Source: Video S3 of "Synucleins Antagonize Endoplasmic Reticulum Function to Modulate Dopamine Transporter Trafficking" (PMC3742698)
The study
The authors use human neuroblastoma SH-SY5Y cells, transfected to express the dopamine transporter (DAT), to ask whether alpha-, beta- and gamma-synuclein affect where DAT goes in the cell and how it gets there.

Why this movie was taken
It is part of the basic description of where DAT is in live cells. The cells express DAT tagged with mCherry and are stained with ER-Tracker, a dye for the endoplasmic reticulum; the caption mentions no added synuclein. Confocal z-stacks of six optical sections, 0.80 µm apart, were taken repeatedly over about 8 min. The stack series loops and is rotated about the x-axis and then the y-axis for display, so changes of outline or viewing angle can come from the rotation. Three panels: red at top left, grey at bottom left, and the two overlaid at right. The panels are unlabelled; red is most likely DAT-mCherry and grey ER-Tracker. No clock or scale bar is visible in the frames seen, and the frame interval is not stated.

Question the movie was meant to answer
How is the DAT signal distributed within the cell, and how does it compare with the ER dye in three dimensions and over time?

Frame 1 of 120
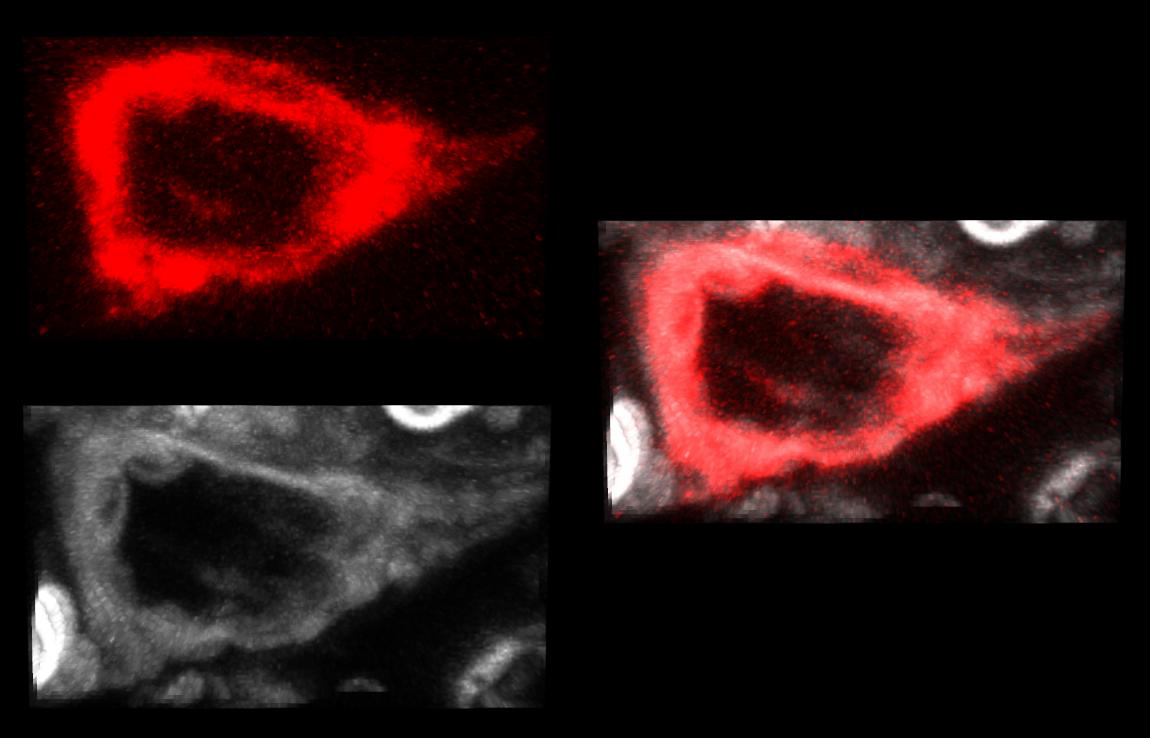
The dopamine transporter is a twelve-pass membrane protein that clears dopamine when it sits at the cell surface. From other work, DAT is made and folded in the ER, assembles into oligomers, leaves in COPII vesicles that depend on the coat subunit Sec24D (PMC3194265), passes through the Golgi to the plasma membrane, and cycles through endosomes. The movie probes how much of the DAT pool in a living SH-SY5Y cell lies with the ER, with no synuclein mentioned as added.

At the start, one transfected cell holds abundant DAT-mCherry throughout the cytoplasm surrounding its nucleus, the large dark centre that both labels largely spare. DAT is densest where the cell body narrows and in parts of the collar, and continues faintly into a tapering process. ER-Tracker fills much the same perinuclear cytoplasm and is also brighter than average at DAT's densest spots, so a large share of DAT is probably in or close to the ER, as expected for a heavily expressed membrane protein still being made. The match is incomplete: DAT outweighs the dye along the lower outer margin and toward the process tip, perhaps in post-ER carriers or surface membrane. DAT rises smoothly inward from the cell edge with no surface rim, although signal saturated over about 15% of the cell could hide internal structure, and confocal overlap cannot separate ER from tightly packed endosomes. Surrounding material takes up ER-Tracker but shows little DAT, consistent with untransfected neighbours. The intensely stained rings are smaller than the nucleus, so they may be blebs, vacuole-like bodies or pieces of dying cells rather than whole rounded cells.

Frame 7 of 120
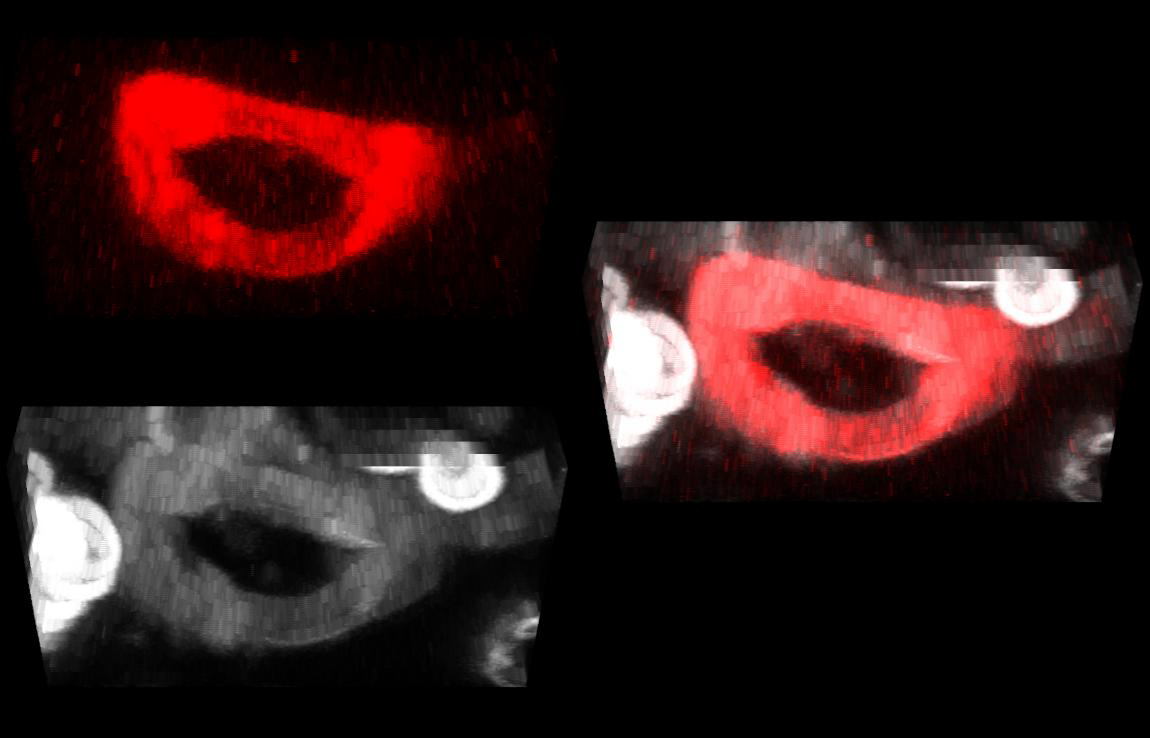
The DAT cell begins to draw in its end away from the process while its transporter pool stays with the ER-rich cytoplasm. That end moves inward along the axis about which the view turns, a direction the tilt does not shorten, whereas the process side of the cell body retreats much less. So the loss of the ragged lower corner and the rounder outline are partly real, from movement of the cell or a change of imaged depth, and not only viewing angle.

DAT-mCherry and ER-Tracker still form one thick shell around the nucleus, and both encroach on it together as the view tilts. The smaller dark nucleus therefore probably reflects cytoplasmic wall projecting across it, rather than nuclear shrinkage. Their overlap holds through some depth, as expected if much of the DAT is in ER membrane wrapping the nucleus. No separate DAT puncta or bright surface rim emerge, which gives no sign of a wave of export.

DAT in the process fades. DAT still outweighs the dye toward the process, while the excess along the lower margin is less evident, so that mismatch may have been partly view-dependent. The neighbouring dye-rich round bodies remain almost free of DAT.

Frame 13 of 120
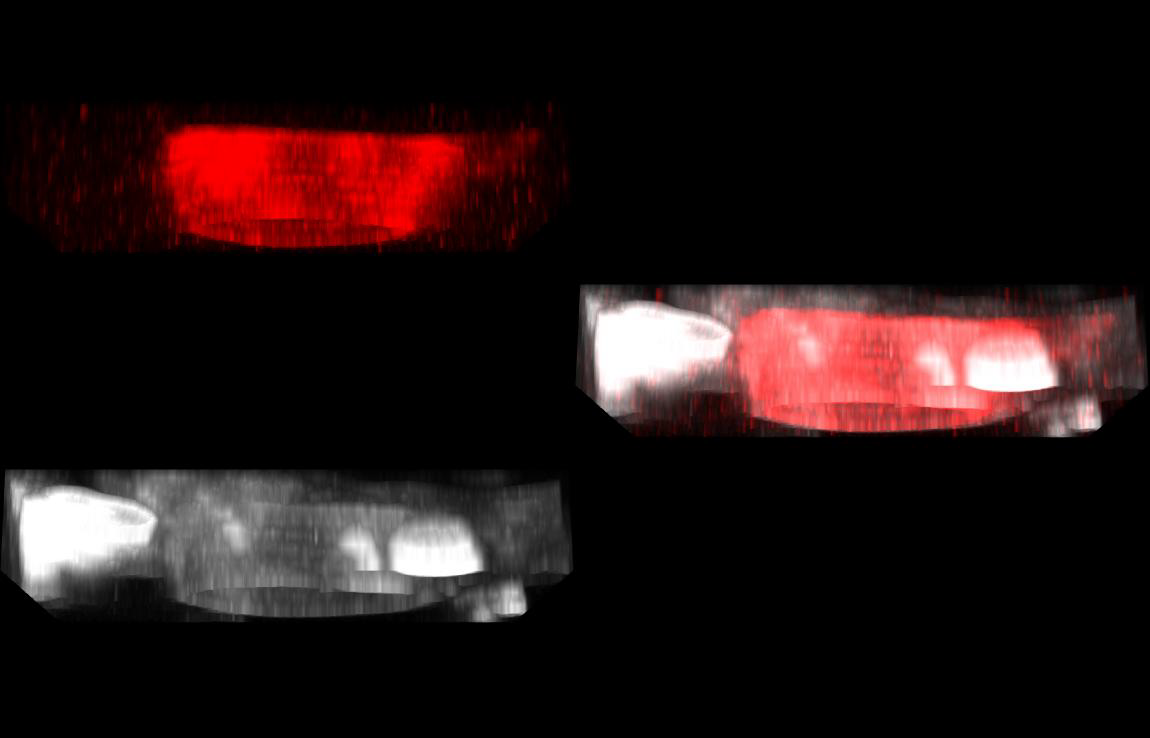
The DAT pool forms a wall around the nucleus through the imaged depth, matching the ER-rich cytoplasm. As the view approaches side-on, the nuclear gap narrows steadily and disappears behind DAT and ER-Tracker together. The nucleus has not filled with transporter: it is now seen through its cytoplasmic wall, and the DAT signal stays somewhat weaker mid-cell than at either end.

DAT reaches both faces of this thin stack without an obvious separate surface layer, which fits a large ER-associated pool but does not exclude some DAT at the plasma membrane or in endosomes. The cell's end away from the process keeps drawing inward in steps, in a direction the tilt does not shorten.

The dye-rich body near the process gains a neighbouring bright mass that later looks detached. Because its shape changes more abruptly than the tilt alone suggests, it may be a loosely attached, dying cell or debris. It lacks matching DAT, so its overlap with the DAT cell is probably projection.

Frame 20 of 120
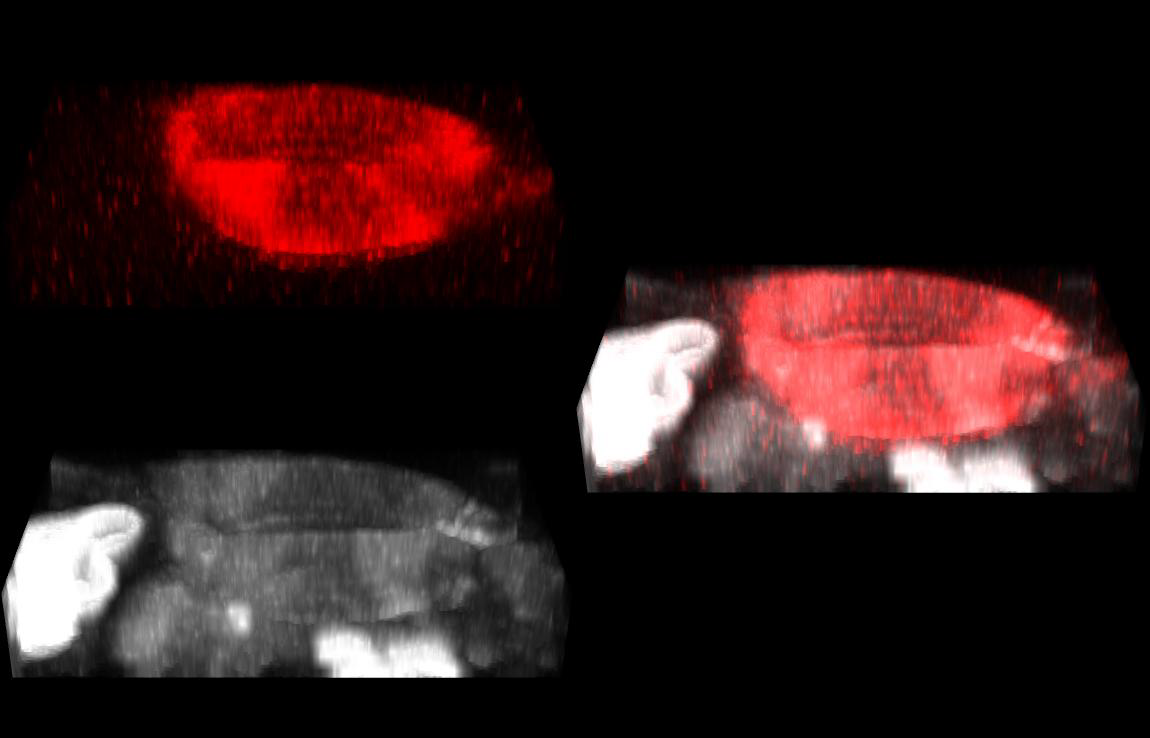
The transporter pool keeps its arrangement as the view passes edge-on and opens from the opposite side. DAT-mCherry again surrounds a weaker, probably nuclear centre in the exposed end section, with a continuous DAT-rich wall beneath it. ER-Tracker shows a similar but fainter face and wall, supporting a largely ER-associated pool in both dimensions. Edge-on, DAT spans the full stack and narrows toward one side, so the cell probably tapers and extends beyond the six sections. The earlier note's lack of a surface layer at the stack faces is therefore weak evidence, because those faces may cut through cytoplasm rather than mark plasma membrane.

Faint DAT reappears in the process, so the process has not been lost. The cell's end away from the process has stopped retreating. The dye-rich bodies separate from the DAT cell as the angle opens, and a dim, DAT-poor neighbour emerges beside it, supporting their earlier overlap as projection. No DAT redistribution is evident.

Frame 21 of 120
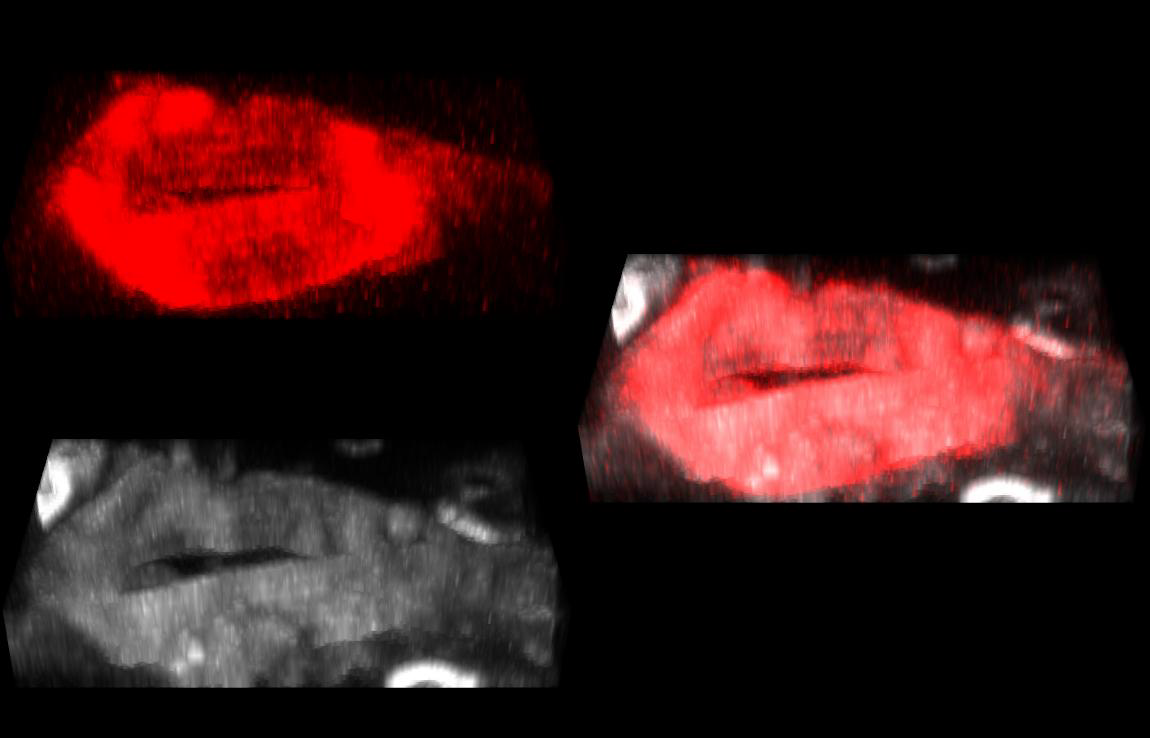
The abrupt change is almost certainly the stack series looping back to its first time point, so the cell did not suddenly swell or make more transporter. The broad cell body, its lobed margin, the DAT-filled base of the process and the neighbouring dye-rich rings all return in one step, while the tilt barely changes.

Read in reverse, the jump shows the real change over the roughly 8 min: the end of the DAT cell away from the process withdraws while its process side extends outward, so the imaged cell body becomes smaller, rounder and displaced toward the process. This displacement runs along the rotation axis, so viewing angle cannot produce it. Focal drift up the tapering cell would draw both ends inward, so it cannot be the whole cause. The cell body probably moved or pulled in its rear, although imaging stress could have prompted that. The dye-rich neighbours changed from rings to solid bodies. DAT also dims, with bleaching or a thinner sampled layer as possible causes.

At both ends of the pass, DAT and ER-Tracker share the perinuclear cytoplasm, and at the restart both spare the same nuclear slit. The ER-associated pool therefore persists, with no visible shift to the surface.

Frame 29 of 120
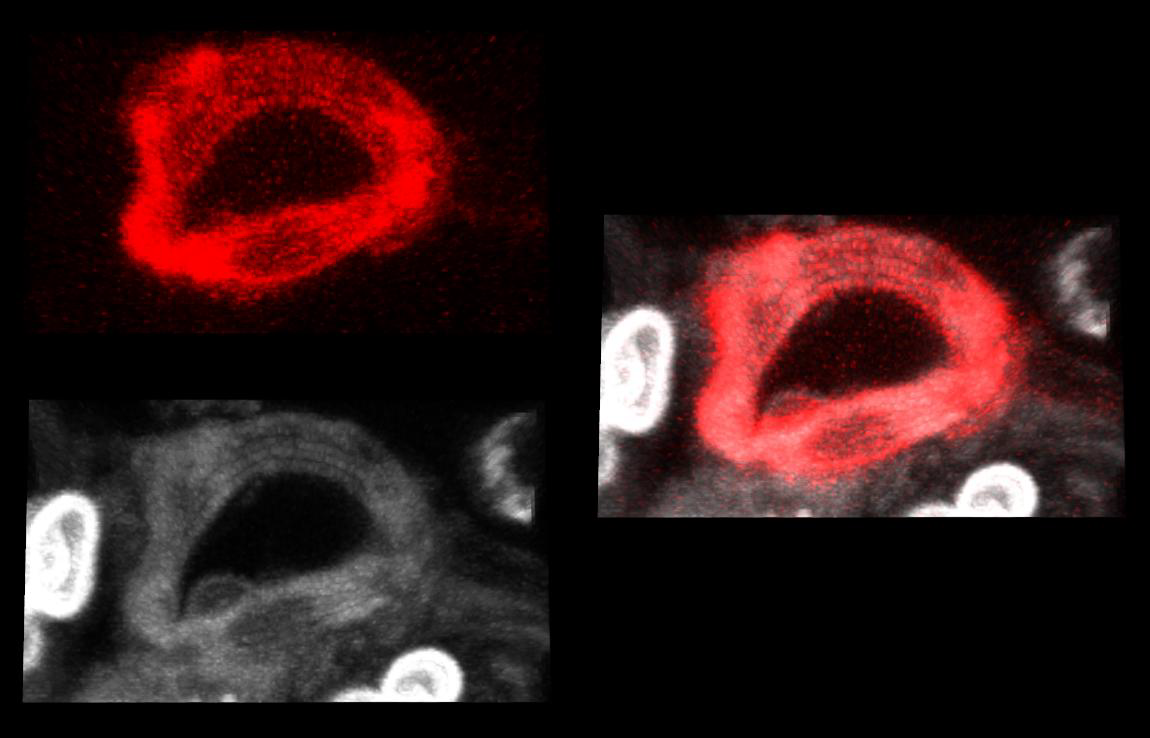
The DAT pool remains in a continuous cytoplasmic collar around the nucleus, which both DAT-mCherry and ER-Tracker spare almost completely as the view opens nearly face-on. This fits transporter held largely in ER and other cytoplasmic membranes, with none evident inside the nucleus. A small rounded lobe, outlined by ER-Tracker and containing weaker DAT, indents one nuclear corner and persists through several angles, so it is probably ER-bearing cytoplasm pressing into the nuclear envelope. The fainter strands beside it disappear and may have been overlying cytoplasm.

An oval patch below the nucleus is poor in both labels, perhaps an organelle cluster displacing ER. The match is again incomplete: DAT is densest at the collar's two ends, where ER-Tracker is not correspondingly brighter, leaving room for a Golgi, endosomal or surface fraction. The nested arcs are probably section steps rather than ER sheets.

The smaller outline and fading process repeat the looped time course, so they are not independent evidence for retraction.

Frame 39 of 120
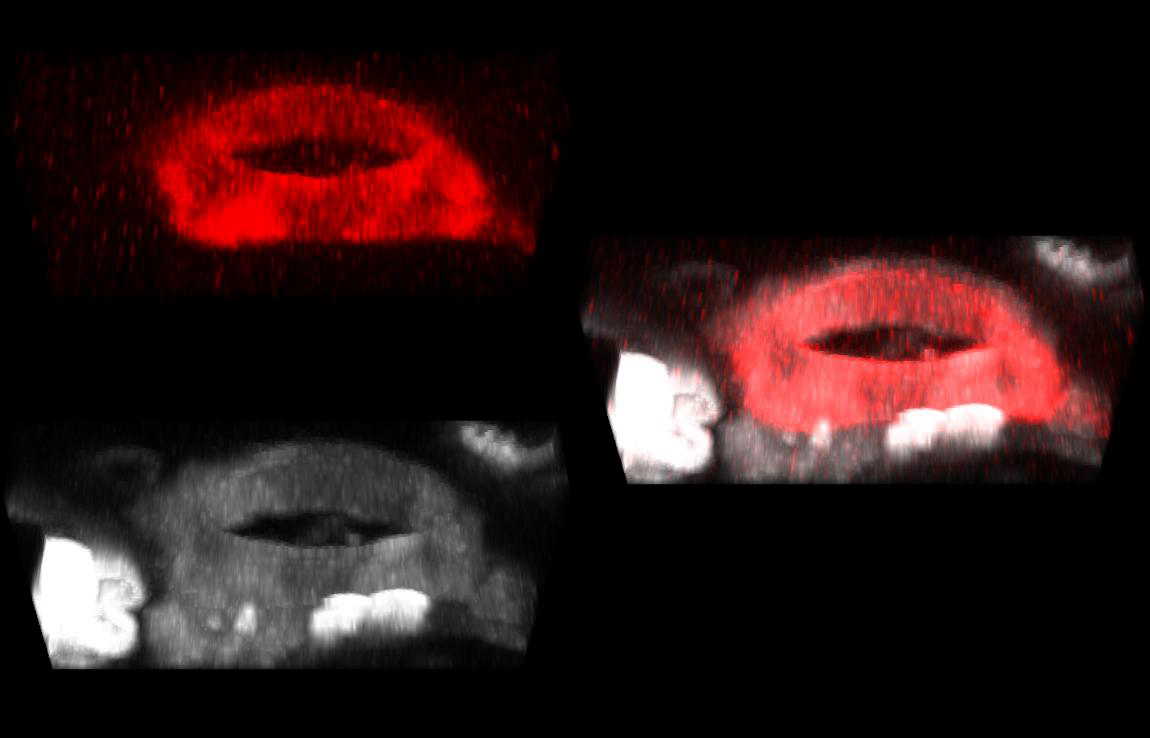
The transporter pool stays in the ER-rich cytoplasm around the nucleus as the view passes face-on and tilts over. The nuclear gap first opens wide, then closes to a slit behind its cytoplasmic wall, which is projection rather than nuclear shrinkage.

A short strand carrying ER-Tracker and a trace of DAT crosses the face-on nuclear area. It could be a nuclear-envelope fold or cytoplasm above or below. The indenting lobe loses its rounded outline in one step, but low ER-Tracker-bearing bumps remain on the same stretch of nuclear border in the following stacks. The indentation therefore changes shape or depth rather than vanishing. The label-poor patch beside it does largely disappear.

DAT returns in the base of the process, so the process has not been permanently withdrawn. The DAT cell meets its ER-Tracker-stained neighbour at a sharp boundary, and even intensely stained bodies lack matching DAT, so dye bleed-through is unlikely to explain the overlap. Along the upper margin the dye slightly exceeds DAT, giving no support for a surface-enriched rim there.

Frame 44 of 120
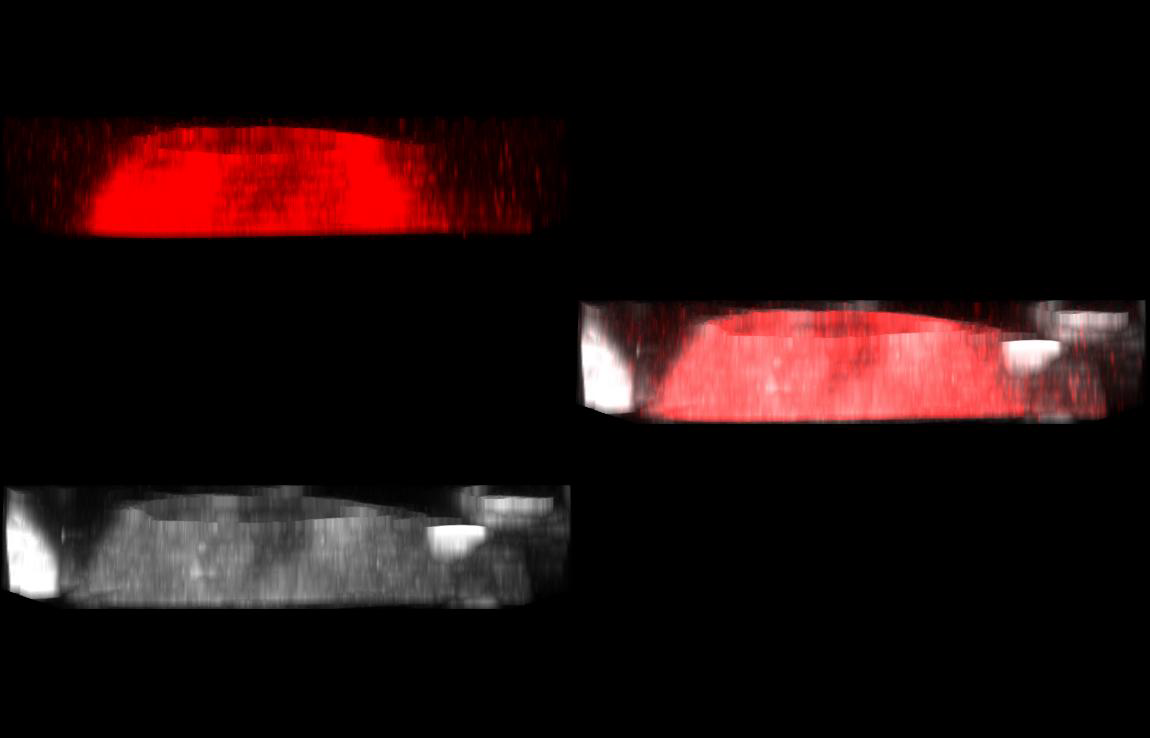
The DAT cell has not just filled up with transporter: the sudden broad, bright cytoplasm is again the loop's return to its first time point, so it adds no independent evidence of redistribution. From there, DAT and ER-Tracker form one thick wall as the view tips side-on, and both are weaker mid-cell, probably where the nucleus lies behind or within it. Their match through depth continues to favour a largely ER-associated pool.

Shortly after the restart, the DAT cell's steep end, away from the process, moves inward and becomes sloped and its process fades, while the dye-rich neighbour changes from a thin strip to a thicker body. This is more abrupt than the tilt and marks the next stack, about 50 s later. Every cell is updated at that step, so the shared timing does not show whether the cells moved or the focus did.

DAT is near saturation across much of this view, and it shows no consistent excess over the dye along the margins, so no surface layer can be read from it.

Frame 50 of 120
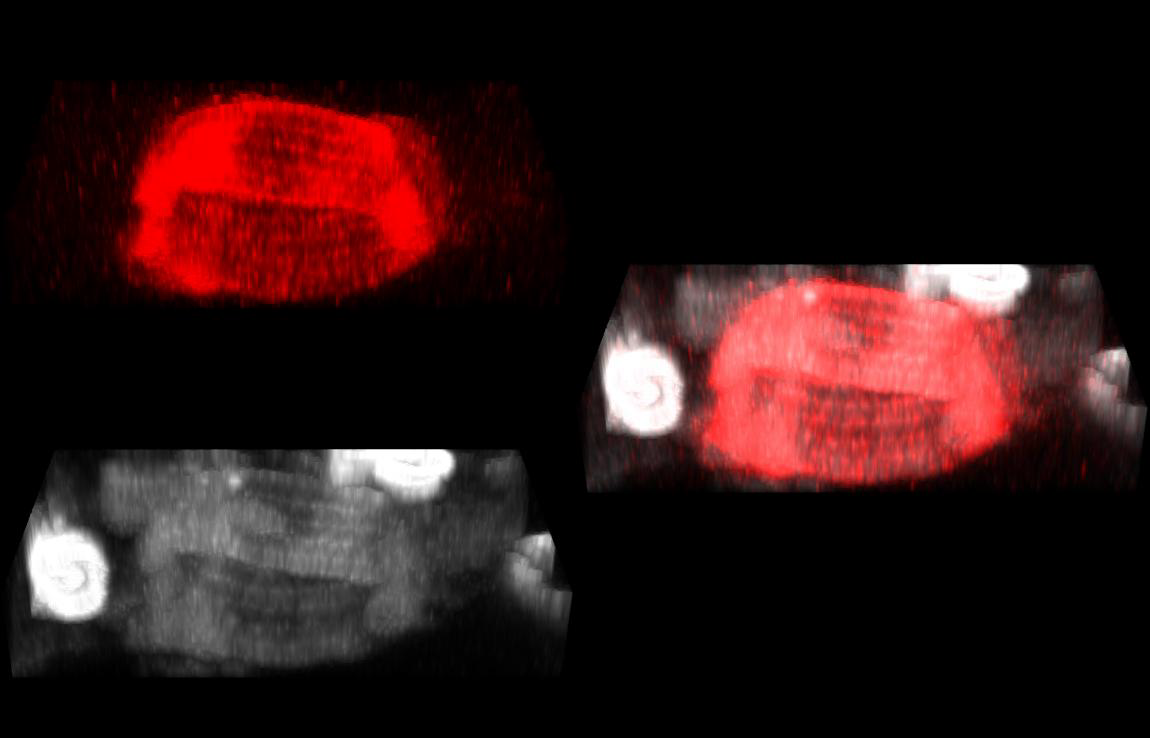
The transporter pool keeps its sleeve-like arrangement as the view passes edge-on and opens from the other side. Two DAT- and ER-Tracker-filled walls now meet along a line, with the nucleus probably hidden between them. Each wall is weaker in its middle, in both labels, and some speckled DAT and dye remain there. These may be thin parts of the cytoplasm over or beside the nucleus, or pockets where other organelles displace the ER. A weak patch also marked the wall in the earlier face-on view, so at least part of this pattern is probably real structure.

DAT is densest in the flanking cytoplasm toward the cell's ends, where ER-Tracker is more even, again leaving room for a Golgi, endosomal or surface fraction.

The DAT cell rounds as its end away from the process draws inward, while the process side holds its place and the faint process fades. At the later step, a dye-rich neighbour changes from a wedge to a rounded, ringed body and a dim, DAT-poor neighbour appears. The one-sided withdrawal fits movement of the cell better than focal drift alone, which would be expected to draw in both ends. No DAT redistribution is evident.

